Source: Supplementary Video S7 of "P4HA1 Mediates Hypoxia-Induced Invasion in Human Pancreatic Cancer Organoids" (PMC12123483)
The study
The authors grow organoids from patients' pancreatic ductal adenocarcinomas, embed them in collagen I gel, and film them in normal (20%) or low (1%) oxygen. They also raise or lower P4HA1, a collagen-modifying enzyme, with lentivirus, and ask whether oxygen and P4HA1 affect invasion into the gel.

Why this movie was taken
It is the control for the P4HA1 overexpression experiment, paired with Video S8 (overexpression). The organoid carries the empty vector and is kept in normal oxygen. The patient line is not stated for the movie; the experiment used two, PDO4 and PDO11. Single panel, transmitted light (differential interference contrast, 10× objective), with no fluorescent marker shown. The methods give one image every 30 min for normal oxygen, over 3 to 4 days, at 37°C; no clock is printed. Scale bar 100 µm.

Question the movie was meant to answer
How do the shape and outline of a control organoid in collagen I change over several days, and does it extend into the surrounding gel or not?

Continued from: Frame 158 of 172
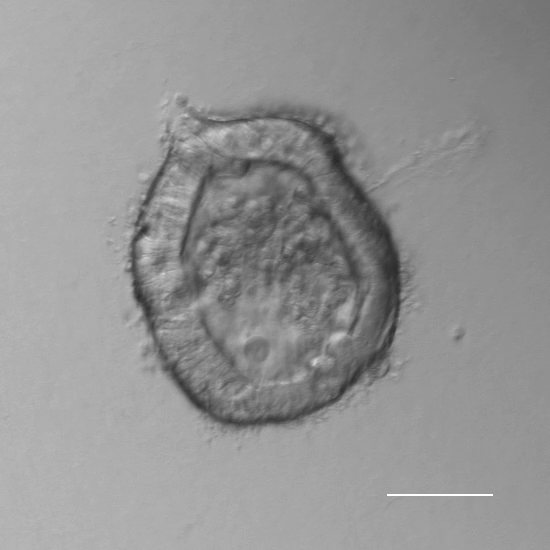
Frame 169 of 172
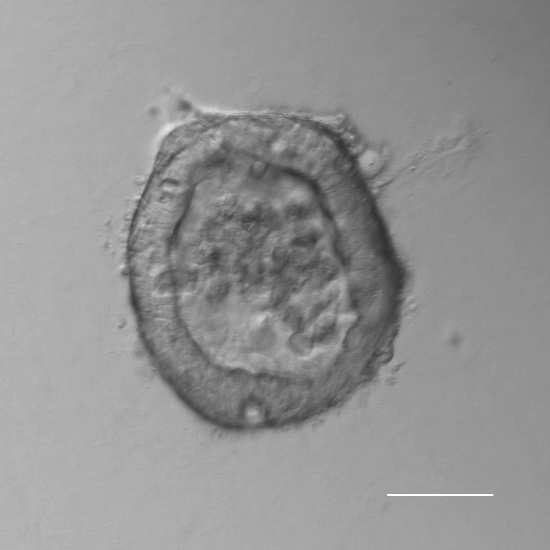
The organoid swells again, its first clear gain in size since the early inflation. Over about 5.5 h it widens by roughly 8 µm, the basal surface moves outward along the thick flank and thick end by 4–9 µm, and the lumen section grows by perhaps 15%. Fluid re-entering the lumen is the likeliest cause, with growth of the wall possibly adding to it; a late shift of focus may exaggerate the amount.

The beak at the shoulder persists for about 4.5 h, then seems to give way to a blunt corner in the last hour, with small bodies beyond it and a taut line beside the adjoining wall. The bodies at its tip blur in the same frames and a bright fringe returns, as when this corner went out of focus before, so the beak has probably left the focal plane rather than retracted. It has not lengthened into an invasive strand.

The thick end deepens inward from about 35 to 50 µm, consistent with taller or crowded columnar cells, although the section changes too. A vacuole-like body slides over 20 µm along it, and the apical rounded body near the beak moves about 15 µm away from it; cells probably still rearrange within the sheet. Luminal clumps shift and separate.

A rounded body about 20 µm wide appears beside the granular trail within 2.5 h and stays against the wall, perhaps an extruded cell or bleb. No strand enters the collagen.

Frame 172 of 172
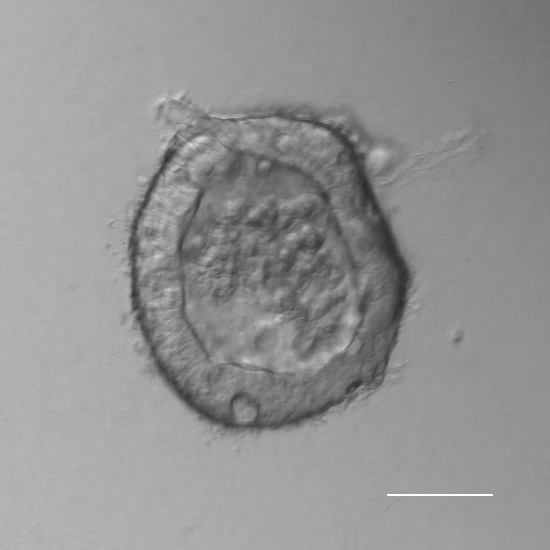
The epithelium ends the movie as a closed, tall wall, with little real change over this last 1.5 h. The regained size is held, even after a final refocus, so the swelling was not just blur. The thick end at about 50 µm and the apical rounded body hold nearly steady, and the rounded body beside the granular trail stays outside the wall. The notch in the inner edge near the old spikes smooths out, consistent with small cell rearrangements. The vacuole-like body in the thick end is a smooth sphere about 25 µm wide, made clearer by the refocus.

At the shoulder, back in focus, fine lines link the pointed corner to a ragged tuft 20–30 µm outside, so the beak and its attachment had persisted. This is probably a matrix tether or retained cell material; it is not an advancing strand.

Overall, this control swells from about 290 to 310 µm wide, contracts to about 255 and recovers to about 265 while its wall roughly doubles. It inflates, contracts, thickens and sheds material, but does not clearly invade collagen.

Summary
This tumour epithelium encloses a fluid-filled lumen, probably balancing secretion-driven pressure against junctional and actomyosin tension while gripping collagen basally. At 30 min per frame, it first inflated from about 290 to 310 µm wide (0–5.5 h), its section growing about 15%, as cells shifted around the wall. The sheet then circulated collectively, building from a few hours in, reaching 7–10 µm/h along the wall at 7–13 h, stopping by about 14 h and drifting slowly back until about 20 h. From about 8 h the cyst contracted, quickly until 13 h and then ever more slowly, to about 255–260 µm by 44–54 h. Its wall deepened from about 20 to 40 µm, with transverse borders suggesting tall columnar cells, and rounded, probably shed, cells filled the lumen. The outline then held until about 80 h, when organoid and lumen swelled slightly, ending near 265 µm wide with a wall of 40–50 µm in most places. Its original long axis shortened from 330 (360 at the peak) to about 285 µm. A small beak formed at the shoulder from about 67 h and remained tied to a tuft outside at the end.

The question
The movie answers this clearly for this organoid in this plane, with one ambiguous site. The control changes from a smooth, inflated, thin-walled cyst (frames 1 and 12) to a narrower, angular, thick-walled one (frames 110 and 172). It remains cohesive and sends no multicellular strand or evident migrating cell into collagen. The exception is the shoulder: a short beak in frame 158 is hidden by defocus in frame 169, and in frame 172 fine lines link the corner to a ragged tuft 20–30 µm outside, which could be matrix, debris or cell material. The paired overexpression organoid (Video S8) becomes many-cornered, with several pointed projections. One pair cannot establish an effect, however: another empty-vector organoid in normal oxygen (Video S5) does send out projections. Outgrowth above or below the plane could be missed.

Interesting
First, the early inflation and contraction may have a shared, external trigger. The paired organoid in Video S8 also gains about 15% in outline area by frame 11 and contracts through the same frames, so a change in medium, gel or temperature after mounting is as plausible as a private leak; confidence is moderate. Organoids filmed after a longer settling time would test this. Across such cysts, luminal pressure is known to depend on epithelial permeability (PMC12807866).

Second, the tissue may grow while the cyst shrinks. Wall area in section roughly doubles between frames 1 and 172, more than taller cells on a smaller surface would explain. Division, cell enlargement or movement into this plane are possible; confidence is moderate. Nuclear labelling with 3D imaging, plus EdU, would separate these.

Third, the organoid is mechanically coupled to the gel. A speck beside the thick flank moves inward by nearly 10 µm as the cyst deflates (frames 15–19), and a dot on the granular trail moves about 8 µm toward the wall by frame 110 while the far end of the trail stays put. Fine lines from the wall to the trail and the tuft fit tensed fibres. Elastic recoil and active pulling are both possible; confidence is moderate. Reflection or second-harmonic imaging, bead tracking and myosin inhibition would test this; pancreatic tumour organoids elsewhere shrink their collagen gels in a ROCK-dependent way (PMC9445099).

